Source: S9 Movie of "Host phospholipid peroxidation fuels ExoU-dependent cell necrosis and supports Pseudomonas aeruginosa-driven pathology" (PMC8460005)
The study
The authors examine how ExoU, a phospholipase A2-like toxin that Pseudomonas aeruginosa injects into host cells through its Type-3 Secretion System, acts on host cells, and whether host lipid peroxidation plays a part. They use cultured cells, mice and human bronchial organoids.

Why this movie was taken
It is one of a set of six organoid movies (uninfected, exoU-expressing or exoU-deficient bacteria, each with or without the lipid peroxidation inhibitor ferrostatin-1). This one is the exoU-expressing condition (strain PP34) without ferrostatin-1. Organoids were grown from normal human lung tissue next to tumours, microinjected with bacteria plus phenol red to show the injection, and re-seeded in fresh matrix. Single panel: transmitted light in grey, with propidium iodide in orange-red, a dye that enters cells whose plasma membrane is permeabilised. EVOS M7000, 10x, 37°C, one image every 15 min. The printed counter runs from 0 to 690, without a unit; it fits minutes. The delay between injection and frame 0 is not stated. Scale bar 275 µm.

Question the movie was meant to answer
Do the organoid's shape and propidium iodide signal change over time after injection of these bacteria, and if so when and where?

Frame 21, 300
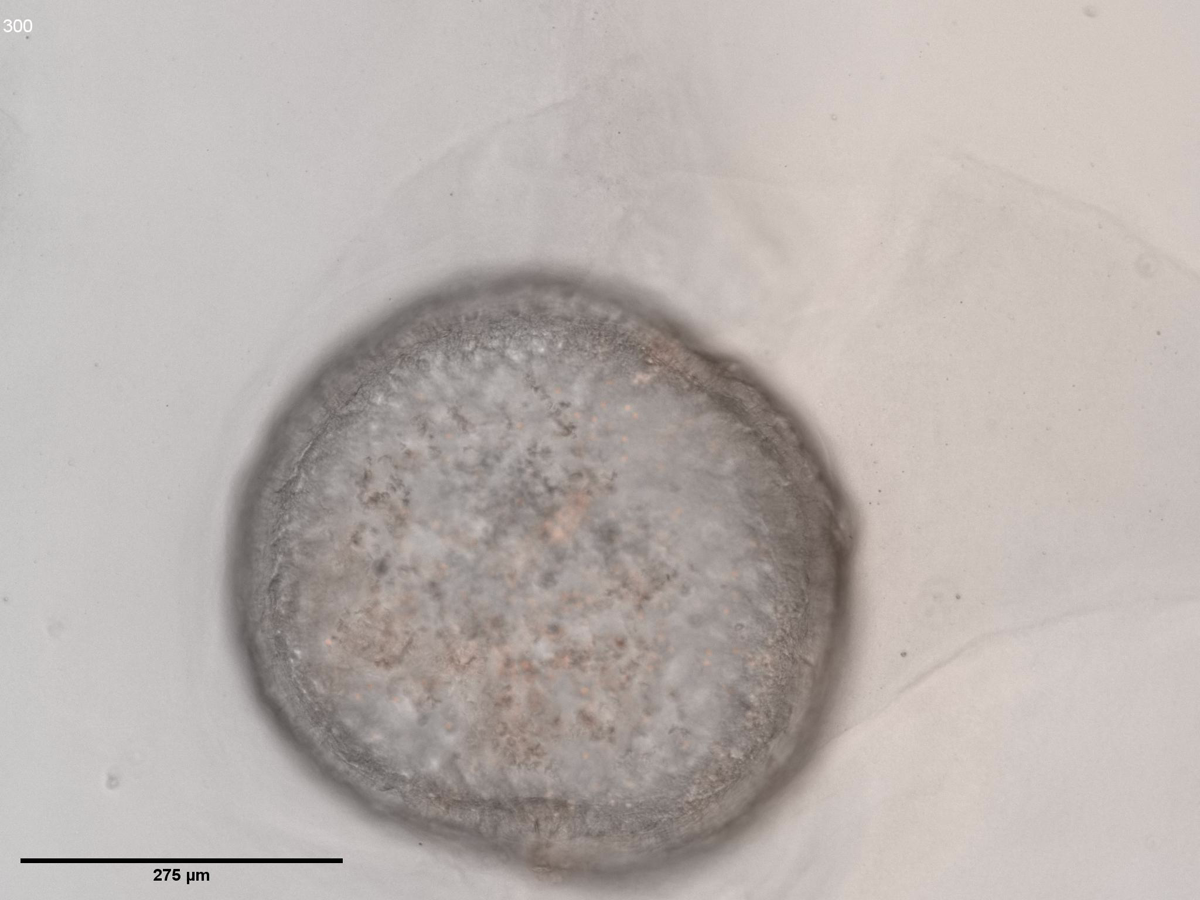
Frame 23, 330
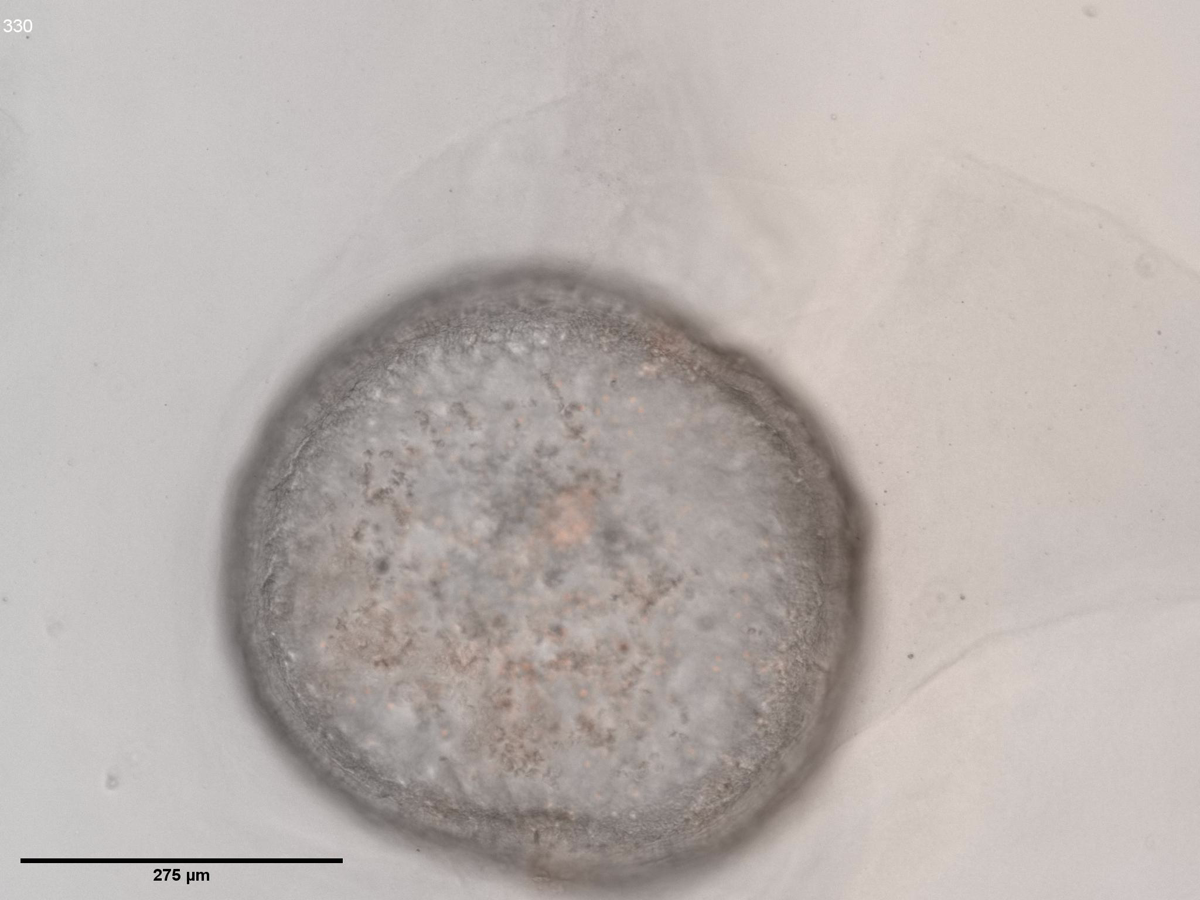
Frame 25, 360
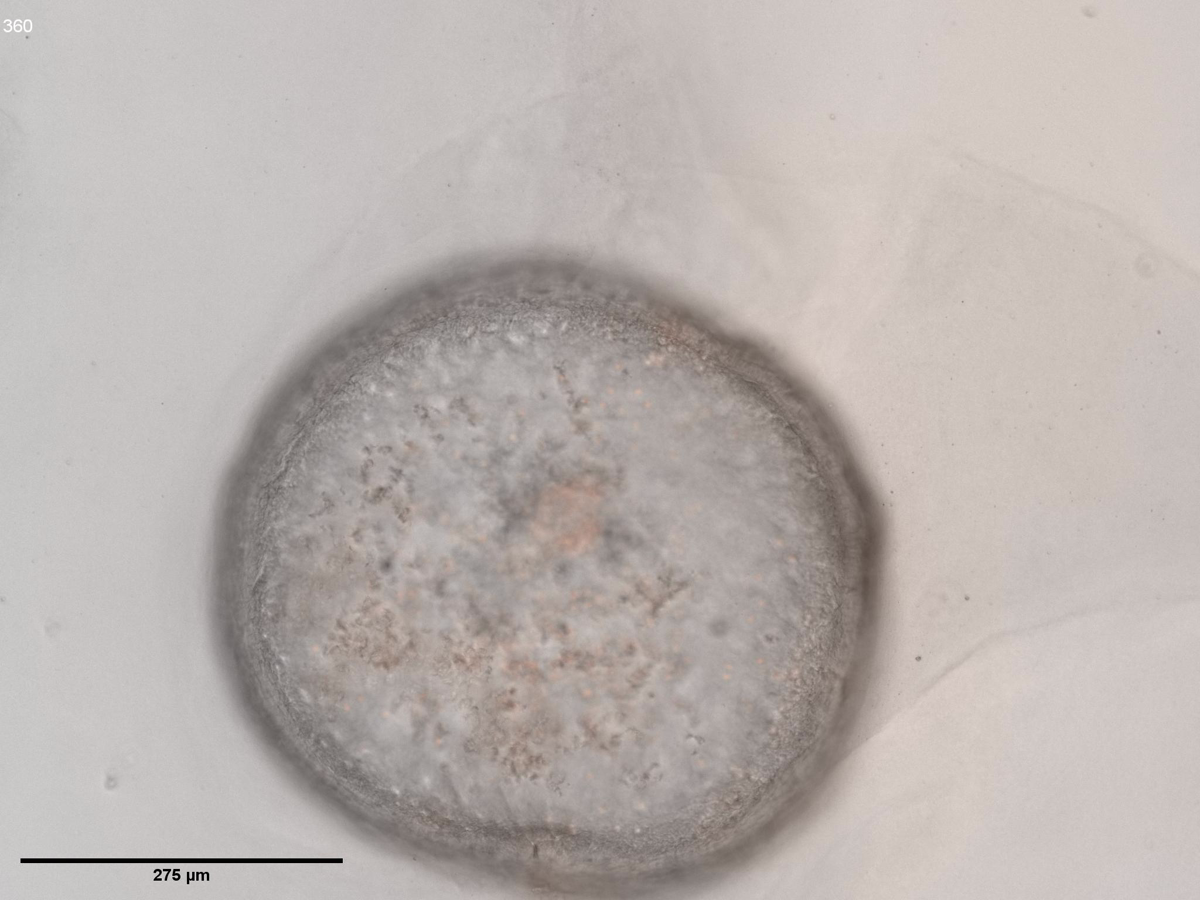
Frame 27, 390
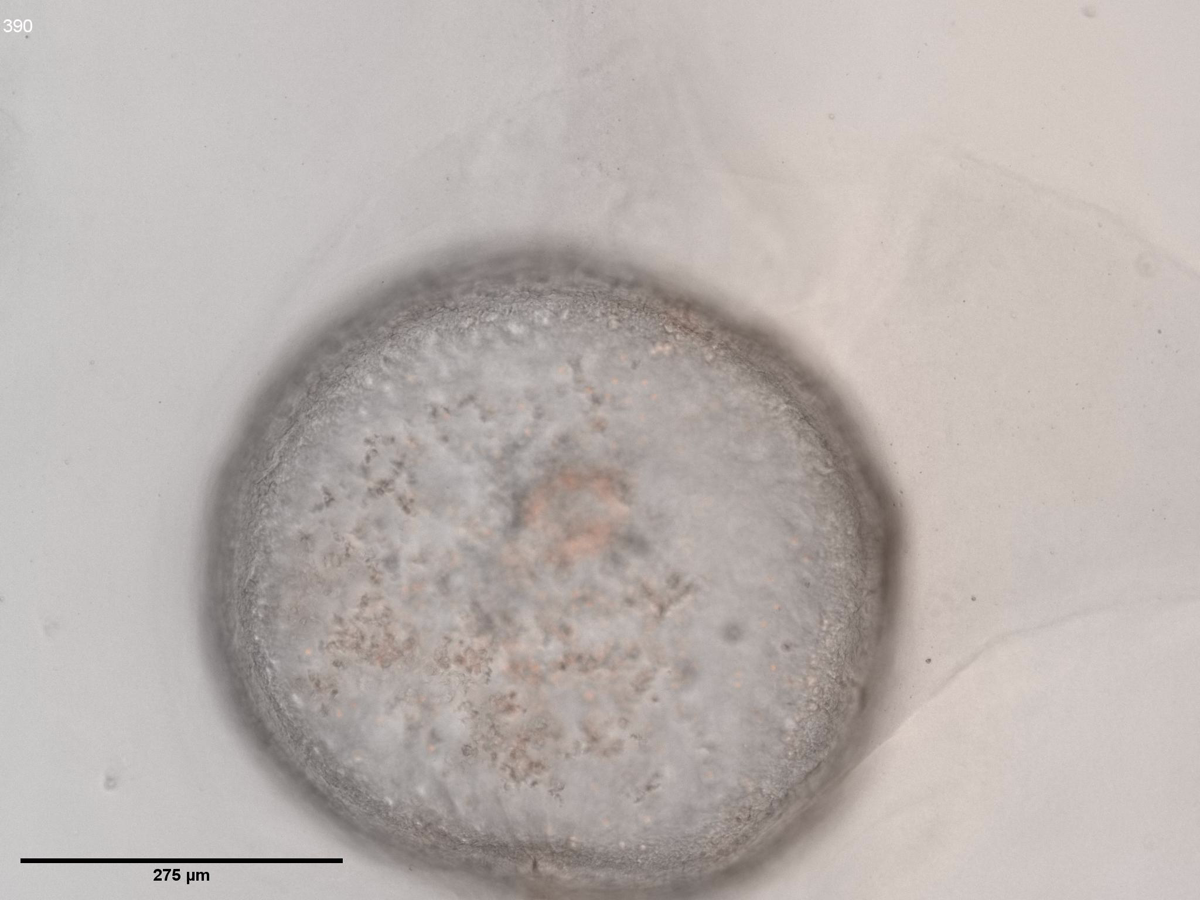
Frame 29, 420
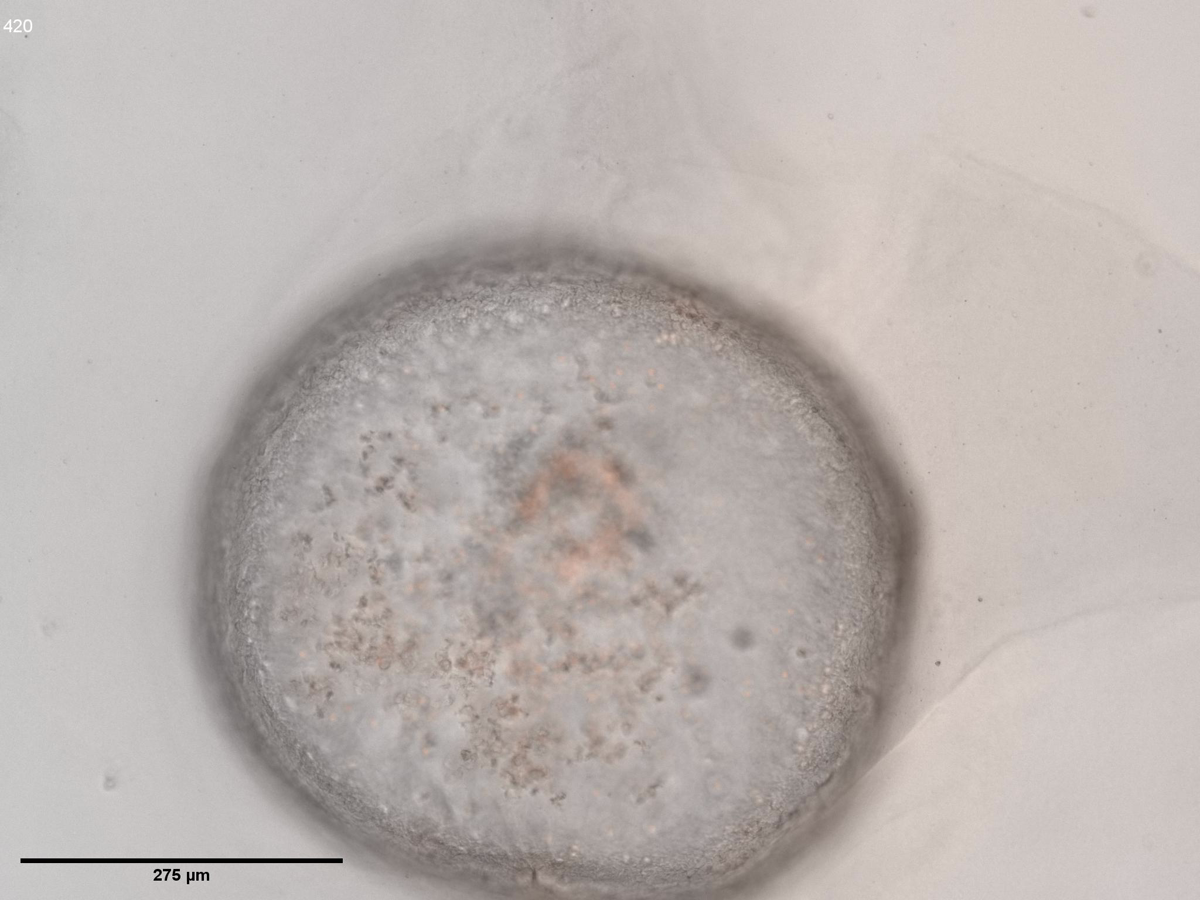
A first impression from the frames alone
The infected cyst reverses from shrinking to strong swelling as the lethal patch starts to grow. Seen: after slow shrinkage, the cyst begins to widen after about clock 255 and grows from about 520 to 635 µm by 450-465, pushing matrix specks outward. The streak begins to gain propidium iodide signal at about 285. According to the earlier comparison of companion movies, the exoU-deficient organoids did not swell, while the exoU-expressing one with ferrostatin-1 did, by less. Inference: net fluid entry may be part of the ExoU response and largely independent of lipid peroxidation. Eicosanoids or ATP from injured cells could drive chloride secretion, or luminal solutes could draw water in. A cyst that holds pressure while a patch of wall dies also implies that the seal is kept or plugged at that patch.

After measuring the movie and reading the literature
Infected airway cyst swells, then abruptly collapses
In one film, a human airway organoid injected with toxin-carrying bacteria first shrank, then swelled for about three and a half hours as a dying patch appeared on it, and then abruptly shrank while a sac of material appeared beside it; the second such organoid, given a protective drug, swelled less and also collapsed.

The tests that would settle the cause, matched bacterial load, catalytically dead ExoU, channel blockers and replicates, cannot be run on these movies. What follows is one cyst per condition.

The S9 cyst does what the first reader saw. It shrinks from 557 to 520 µm over 225 min, turns at clock 240-255 and reaches 622 µm at 465. Matrix specks around it are pulled in, pushed out (92% of 345 tracked patches) and pulled in again, and left, right and top diverge while it swells. So the expansion is real. Its size is less certain: nearby matrix moved 14.5 µm while the outline's radius grew about 50 µm, and rim blur increased; the spherical estimate of +71% in volume may be too high. The labelled streak, present from frame 1, starts to brighten about 30 min after swelling begins, but stretch and focus could affect that order, and other propidium-positive material was bright earlier.

The finding left out the ending. At 465-480 a granular sac appears in the matrix as the cyst begins to shrink, reaching 511 µm at clock 600. Fluid entry followed by wall failure is the simplest inference; neither pressure nor rupture was measured.

Among six organoid movies, shrink-swell-collapse occurs in 2 of 2 exoU+, 0 of 2 exoU- and 0 of 2 uninfected cysts. In S10 (exoU+, ferrostatin-1) all 293 tracked patches moved outward, and the cyst collapsed in its last frames. Against a strong claim, S10 peaks only 3.4% above its starting diameter, and uninfected S8 swells by 2-3%. A sac is clear only in S9. Two against two is too few to assign the swelling to ExoU, and one cyst per drug arm cannot show independence from lipid peroxidation. Refilling after the injection wound, or differences in bacterial load, remain open.

The paper reports 'complete organoid collapse' and plots only propidium iodide; its S9 stills at 0, 9.5 and 11.75 h miss the peak. The nearest known result I opened, swelling then bursting of enterotoxin-treated pig enteroids, makes the sequence a known kind. ExoU-driven PGE2 offers an untested route; abstracts on reduced CFTR secretion point the other way. What is left as new is the sequence in live-infected human airway cysts, 2 of 2, and the hint that 'collapse' here follows inflation.

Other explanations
1. Recovery from injection (puncture leak, reseal, refill). For: both exoU+ cysts shrink first; a PI streak is there from frame 1 of S9; S10 barely exceeds its starting size. Against: 0 of 2 injected exoU- cysts refill; S9 exceeds its start by 12%. About 30%, perhaps as a contributor.
2. Bacterial load or growth rather than ExoU. For: the S9 sac is full of fine granules, possibly bacteria; load was not measured. Against: only that S11 and S12 do not swell. About 30%.
3. Spontaneous variation. For: 1 of 2 uninfected cysts (S8) swells 2-3% and deflates without treatment by bacteria. Against: S9's 20% and S10's 9% rise from minimum, both ending in collapse. About 15%.
4. Focus or stage drift. Part of the outline's growth in S9 may be blur, and S10 also translated (right patches +19.6, left 10.2 µm), but opposite sides diverge in both. S10 frames 1-8 refocus (30/363 tracked), so its early shrinkage is unsure, though the inner rim also narrows 569 → 540. As the whole explanation, under 5%.
5. Flattening or wall spreading without volume gain: not excluded in 2D; about 10%.
These overlap and do not sum to 1.

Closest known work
Nearest, opened by keyword: PMC8235647. Porcine enteroids swell with ETEC enterotoxins but not with an enterotoxin-negative mutant's supernatant, stretch thin, and some suddenly burst, then re-swell. Same: bacterial factor, swelling, rupture. Differs: gut, added toxin preparations, about 2 h, no live infection and no cell-killing phospholipase. Left as new: hours-long swelling then collapse in live-infected human airway cysts carrying exoU+ bacteria, 2 of 2.
PMC5557605 (opened by keyword): ExoU raises arachidonic acid and PGE2 in lung epithelial monolayers; no fluid or volume.
PMC10449475 (opened by keyword): airway organoids microinjected with M. abscessus; swelling appears only in the forskolin CFTR assay.
Search abstracts only, not opened: PMC10937908, PMC9769610, PMC11649544, PMC4111512; PMC3063759 and PMC4446214 (P. aeruginosa reduces CFTR chloride secretion, the opposite sign).

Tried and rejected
Dense optical flow gave no output; replaced by patch matching. The automatic outline of S12 caught the neighbouring cyst and scale bar; width at one row was used (470 → 447 µm). Duplicated frames, drift and focus were tested and rejected as the whole cause of the swelling, though blur may enlarge it. Sac volume was not measured, so mass balance is untested. S9's late re-widening (511 → 526 µm, frames 41-47) was not interpreted: the rim is heavily blurred.

